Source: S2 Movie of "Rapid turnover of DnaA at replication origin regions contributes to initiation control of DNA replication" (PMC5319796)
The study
The authors use photobleaching recovery and single-molecule tracking in live bacteria to study how the initiator protein DnaA behaves at the replication origin, the replication machinery and elsewhere on the chromosome, and what its regulators do.

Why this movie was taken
It is an example of single-molecule tracking of YFP-DnaA in a live, exponentially growing B. subtilis cell. The strain is probably ME15 (not stated in the caption): YFP-DnaA made at a very low level (0.01% xylose) from the amyE locus, alongside untagged DnaA. Bright pixels are YFP signal (shown in grey) over camera noise; most YFP is bleached first so that single molecules can be seen. One panel; the yellow line is presumably the cell outline. The caption says the trajectory is drawn in blue, though none shows in the first or last frame. Frames are 41 ms apart (15 frames, about 0.6 s), played at 10 frames/s. No clock or scale bar; camera pixels are 100 nm.

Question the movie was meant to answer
Where in the cell is the YFP-DnaA signal in each frame, and does its position change from frame to frame?

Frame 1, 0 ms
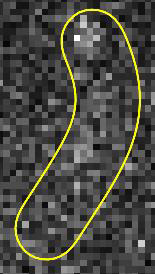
DnaA is the AAA+ ATPase that starts chromosome replication: its ATP-bound form assembles on DnaA boxes at oriC and opens the duplex for helicase loading. It also binds boxes elsewhere on the nucleoid, where it can act as a transcription factor. In B. subtilis, regulators such as YabA, Soj, SirA and DnaD restrain or remodel this assembly, and YabA can link DnaA to the replisome's clamp, DnaN. Tracking tests how long DnaA stays put: a tightly bound molecule should hold its position over several 41 ms frames, whereas one that samples DNA briefly or diffuses should move away.

The rod here is about 4 µm long and 1 µm wide, and most of its YFP-DnaA is probably already dark. The remaining signal is strongest near one pole, in an uneven patch about 0.4 µm wide at half height. An immobile YFP-DnaA molecule in another recording by these authors looks about as wide (0.30–0.45 µm), so one molecule that barely moved during the exposure would suffice, though more than one is not excluded. A patch of almost the same strength lies near mid-cell, so a second YFP-DnaA is probably lit there. Untagged DnaA is invisible and the origin is unmarked, so one frame cannot show whether either molecule is bound, or to what.

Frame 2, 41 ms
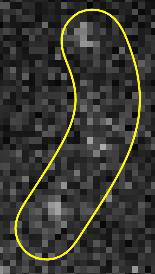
At least two, and probably three, YFP-DnaA molecules are now emitting. The first signal remains near its pole, within about 0.05 µm of its earlier position and about as strong relative to the camera noise. A shift that small is what a molecule held on DNA would show, but two noisy frames cannot exclude slow or confined movement. The mid-cell signal is also still present but has shifted by about 0.3 µm, so that molecule is mobile, unless another has replaced it.

A third, compact patch about 0.2 by 0.3 µm has appeared near the opposite pole, where nothing stood out 41 ms earlier. It is unlikely to be the first molecule relocated: the first signal persists, and crossing about 2.7 µm in one frame would require diffusion several times faster than that of free GFP in E. coli, about 14 µm²/s (PMC9810338). A move of about 1 µm from mid-cell is physically easier, but a signal persists there too. More probably, another YFP returned from a dark state, came into focus, or slowed on DNA after moving too fast to form a spot. Its compactness suggests limited movement during this exposure.

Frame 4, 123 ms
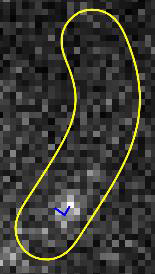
The YFP-DnaA molecule that lit up at 41 ms is still moving locally, staying in the same end of the cell. The authors' track now follows it: about 0.18 µm across the cell's width, then about 0.13 µm toward mid-cell, leaving it roughly 0.22 µm from its start. Freely diffusing cytoplasmic proteins of similar size would typically cover more than half a micrometre per frame, so this molecule is probably slowed by repeated brief contacts with DNA. It is not simply fixed in place, though: an immobile YFP-DnaA in another recording by these authors shifted only 0.03–0.06 µm per frame. Localization error therefore accounts for little of each step, but two steps cannot tell slow diffusion from hopping around one stretch of nucleoid.

Its signal is somewhat stronger at 123 ms than at 82 ms, perhaps from better focus, and its width in both frames is that of a single molecule.

The first molecule's polar signal is gone by 82 ms, and so is the one near mid-cell, probably through bleaching or blinking, although unbinding and rapid diffusion would look the same. Their binding times therefore remain unknown.

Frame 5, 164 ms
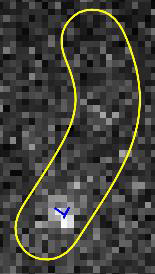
This YFP-DnaA molecule has turned back instead of travelling on. The newest step carries it about 0.2 µm toward its pole, to within roughly 0.05 µm of where it was at 82 ms. After three steps of 0.13–0.18 µm, its net displacement is only about 0.2 µm, so its motion looks confined. That favours DnaA lingering near one stretch of nucleoid, rebinding nearby sites after brief releases. Staying on a single site fits less well: an immobile YFP-DnaA in another recording by these authors shifted only 0.03–0.06 µm per frame, and localization error here should be no larger. Slow diffusion that doubled back by chance would look the same over so few steps.

The brightest pixels are unevenly placed, but the centre of the light as a whole matches the track's end and its width is that of a single molecule, so few photons are enough to explain the unevenness.

No clear signal has returned at the opposite pole, which favours bleaching or departure of the first molecule over a very brief blink.

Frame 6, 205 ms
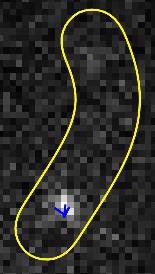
The tracked YFP-DnaA molecule has reversed again, stepping about 0.2 µm toward mid-cell and landing within 0.1 µm of its 123 ms position. After four steps of 0.13–0.19 µm over 164 ms, it is still less than 0.2 µm from its start. An unconfined walk with such steps would typically have gone about twice as far, though roughly one in six such walks would end this close by chance.

Chromosomal loci in E. coli are themselves confined to regions only about 0.08 µm across over seconds (PMC7394560), so jiggling of a bound site cannot explain these steps, and localization error of a few tens of nanometres cannot either. DnaA is more probably releasing and rebinding nearby DNA, or diffusing slowly within a small neighbourhood. Its signal now stands out about twice as strongly from the noise as at 164 ms, arguing against bleaching so far. At about 0.3 µm across it is no wider than an immobile YFP-DnaA, so nothing here requires a second emitter.

A faint haze near the opposite end could be another YFP-DnaA, out of focus or moving fast, but is too weak to count as the first molecule's return.

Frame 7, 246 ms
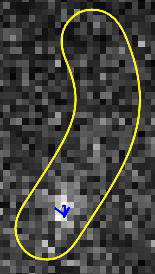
The tracked YFP-DnaA molecule has almost stopped. Its newest step is only about 0.03 µm, against 0.13–0.19 µm for each of the four before, and leaves it within about 0.15 µm of its start after 205 ms. A shift this small is what an immobile YFP-DnaA shows in another recording by these authors, so this DnaA may have stayed on one piece of DNA through this interval. It does not prove a switch from hopping to binding, because a slowly diffusing molecule also takes such a step now and then; the earlier steps, however, are too large to be localization error around a bound molecule.

Its signal is about 0.4 µm wide, somewhat broader than at 205 ms but still within the range of the immobile molecule, so slight movement during the exposure is possible but not required. It also stands out less from the noise than at 205 ms, which makes this position less certain but is not yet bleaching.

The faint haze near the opposite end has not persisted, so it gives no support for a lasting second molecule there.

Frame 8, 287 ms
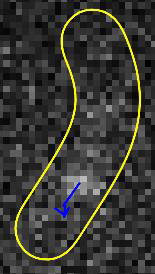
The tracked YFP-DnaA molecule has probably let go of the DNA it was near and moved toward mid-cell. Its newest step is about 0.45 µm, more than twice any earlier one, and puts it about 0.55 µm from its start. Localization error or the jiggling of a bound locus could hardly account for that, and the site it occupied at 246 ms has gone dark, so the light itself has moved.

The signal is slightly weaker relative to the noise but no wider than at 246 ms, about 0.36 µm, so it shows no smear along the path; most of the move may have happened quickly, or between positions sampled only briefly. One step this size corresponds to roughly 1 µm²/s, compatible with diffusion slowed by brief DNA contacts. The near-stationary step before it therefore fits a transient stop, and the confinement I inferred earlier held only for the first 200 ms or so.

The alternative is that the first emitter bleached just as another appeared nearby, and the track joined the two.

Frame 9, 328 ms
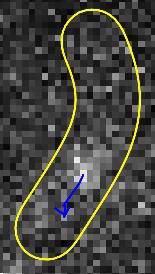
The tracked YFP-DnaA molecule has slowed after its jump. It has moved only about 0.14 µm further toward mid-cell, against 0.45 µm in the step before, and is now almost 0.7 µm from its start. A molecule that leaves one stretch of nucleoid, moves quickly, then lingers at another would behave this way, so DnaA may have met new DNA. One short step is weak evidence, though: a diffusing molecule sometimes takes one by chance, and this step is still about three times what an immobile YFP-DnaA shows.

The signal is about as strong relative to the noise as at 287 ms and slightly broader, roughly 0.43 µm with haze ahead of it, so the molecule was probably not held still throughout the exposure, or was partly out of focus. The old site has not lit up again, and light persists at the new one. That rules out a one-frame fluctuation, but fits a replacement emitter as well as a relocated molecule.

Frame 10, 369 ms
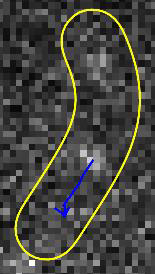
The tracked YFP-DnaA molecule has moved on again, so the slowing at 328 ms was too brief to suggest lasting capture by new DNA. This step carries it about 0.3 µm further toward mid-cell, roughly 1 µm from its start, and its previous position has dimmed. Such a step fits DnaA diffusing slowly through the nucleoid, with brief DNA contacts holding it back. If another emitter took over at 287 ms, that one is mobile too.

Three steps in the same general direction do not imply active transport: diffusion can produce such a run, especially in a narrow rod where most of the free room lies along its length. The surrounding haze has shrunk and the core spans about 0.3 µm, perhaps because the molecule moved less during this exposure or came into better focus.

A faint patch has appeared toward the opposite pole, possibly another YFP-DnaA, but the haze there at 205 ms did not last, so this needs confirmation.

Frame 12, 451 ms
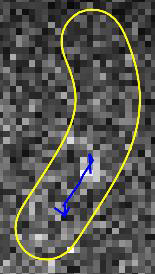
The tracked YFP-DnaA molecule has stopped advancing and turned back, which supports diffusion rather than directed transport. By 410 ms it had shifted about 0.13 µm, more across the cell than toward mid-cell, then by 451 ms it moved about 0.3 µm, mostly back toward its own pole, leaving it roughly 0.8 µm from its start. Its last three positions lie within about 0.3 µm of each other, so it may be searching one neighbourhood of the nucleoid through brief DNA contacts, but diffusion alone could double back like this.

Its signal was weak and diffuse at 410 ms, then stronger and compact at 451 ms, about 0.3 µm across. Slower movement during the exposure or better focus could explain this, as could a new emitter; display contrast changes between frames, but the gain remains when judged against the noise.

The faint patch toward the opposite pole persisted within about 0.15 µm at 410 ms and vanished by 451 ms. That makes a second YFP-DnaA, briefly slowed or in focus before bleaching or leaving, more plausible than at 369 ms.

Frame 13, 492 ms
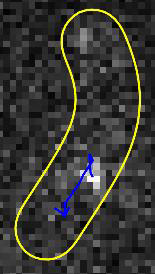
The tracked YFP-DnaA molecule has nearly stopped again, this time about 0.8 µm from where it began. Its newest step is only about 0.06 µm, after 0.3 µm in the previous one, and its bright core overlaps the one at 451 ms. That small a shift fits DnaA held on DNA for at least part of this interval, much as at 246 ms, so the molecule may be alternating between short stops and diffusion. A single short step could equally be chance.

The signal now stands out strongly from the noise, so bleaching is not evident. It is about 0.3 µm wide and centred on the track's end, as compact as an immobile YFP-DnaA, which also fits a molecule that moved little during the exposure.

A distinct patch has appeared near the opposite pole, within about 0.05 µm of where the first molecule was seen at 0 and 41 ms and about as strong as then, after more than 350 ms with nothing there. It could be that YFP returning from a dark state on a molecule still held at the same place, or another DnaA stopping at a favoured site, but one frame cannot identify it.

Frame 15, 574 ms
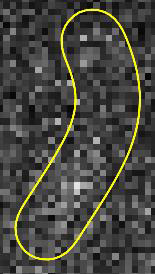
The tracked YFP-DnaA molecule moved on again, then was lost or nearly lost as a trackable emitter. By 533 ms it had stepped about 0.2 µm back toward its own pole, ending roughly 0.6 µm from its start, so the stop at 492 ms was too short to suggest lasting capture.

At 574 ms the authors' track is gone. A few brighter pixels remain within about 0.1 µm of the last position, still above background but well under half as strong. YFP probably bleached, perhaps partway through the exposure, but blinking, defocus or release into fast diffusion could look the same. Loss of light therefore does not time unbinding.

Over about 0.5 s, the steps average to an apparent diffusion of roughly 0.3 µm²/s, only slightly inflated by localization error and assuming one molecule throughout. That is slower than free cytoplasmic proteins and lies between the slow and mobile fractions of another B. subtilis DNA-binding protein, HBsu, about 0.09 and 0.7 µm²/s (PMC7485690), so DnaA was probably sampling the nucleoid through brief contacts.

The patch near the opposite pole had vanished by 533 ms. A single frame of light gives no dwell time there, and its loss, like the tracked molecule's, need not mean release from DNA.

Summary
DnaA starts replication by assembling at oriC, and also binds boxes elsewhere on the nucleoid. To find its sites it must bind, release and search. In this movie a sparse YFP-DnaA signal held its place near one pole for two frames (0–41 ms) and another was seen near mid-cell, shifting about 0.3 µm; both then vanished. A further emitter appeared toward the other pole at 41 ms and was tracked until 533 ms. It stayed within about 0.25 µm of its start until 246 ms, jumped about 0.45 µm toward mid-cell by 287 ms, and was about 1.0 µm away by 410 ms. It then turned back, nearly paused at 492 ms, and ended about 0.6 µm from its start. At 574 ms the track was gone, probably through bleaching.

If this was one molecule, DnaA probably alternated short DNA contacts with slow diffusion, averaging roughly 0.3 µm²/s. Binding itself was not seen, because neither DNA nor origin is marked.

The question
The movie answers this. The signal was near one pole and mid-cell at 0 ms, at those places and near the other pole at 41 ms, and then mainly in the second end. The tracked signal's position does change: locally from 41 to 246 ms, clearly toward mid-cell from 287 to 410 ms, and partly back by 533 ms. The best evidence is the jump between 246 and 287 ms, when the old site went dark, and the continued displacement at 369 ms. Most steps are 0.13–0.44 µm, well beyond the 0.03–0.06 µm shown by an immobile YFP-DnaA in another recording of the same study; only the steps at 246 and 492 ms are that small. Position is least certain at 410 ms and, with no track, at 574 ms, and a change of emitter at 287 ms cannot be excluded.

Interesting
1. The tracked YFP-DnaA lingered locally for about 200 ms, then jumped. It may switch between frequent DNA contact and freer diffusion. Confidence is low: one track, possibly two emitters, and single-state diffusion at 0.3 µm²/s would give so large a step in about one track in five of this length. State analysis of many tracks, with a DNA-binding mutant and shorter exposures, would test this.

2. No stop of the tracked molecule clearly outlasted a frame or two, although it roamed about 1 µm. Most DnaA contacts may be brief, which would let regulators act through fast exchange. Confidence is low, since one molecule may never have met oriC. Tracking with oriC and DnaN marked, with and without YabA, Soj, SirA or DnaD, would show where and when DnaA stays longer.

3. A signal recurred within about 0.05 µm of one place near the opposite pole, at 0, 41 and 492 ms, clearly above the noise each time. One bound YFP-DnaA may have gone dark and returned, or different molecules may stop at the same nucleoid site. Confidence is low: only three frames. A fainter patch about 0.4 µm away at 369–410 ms may be a separate, mobile molecule. Maps of many localizations aligned to a marked origin, plus YFP blinking measured in fixed cells, would separate these.

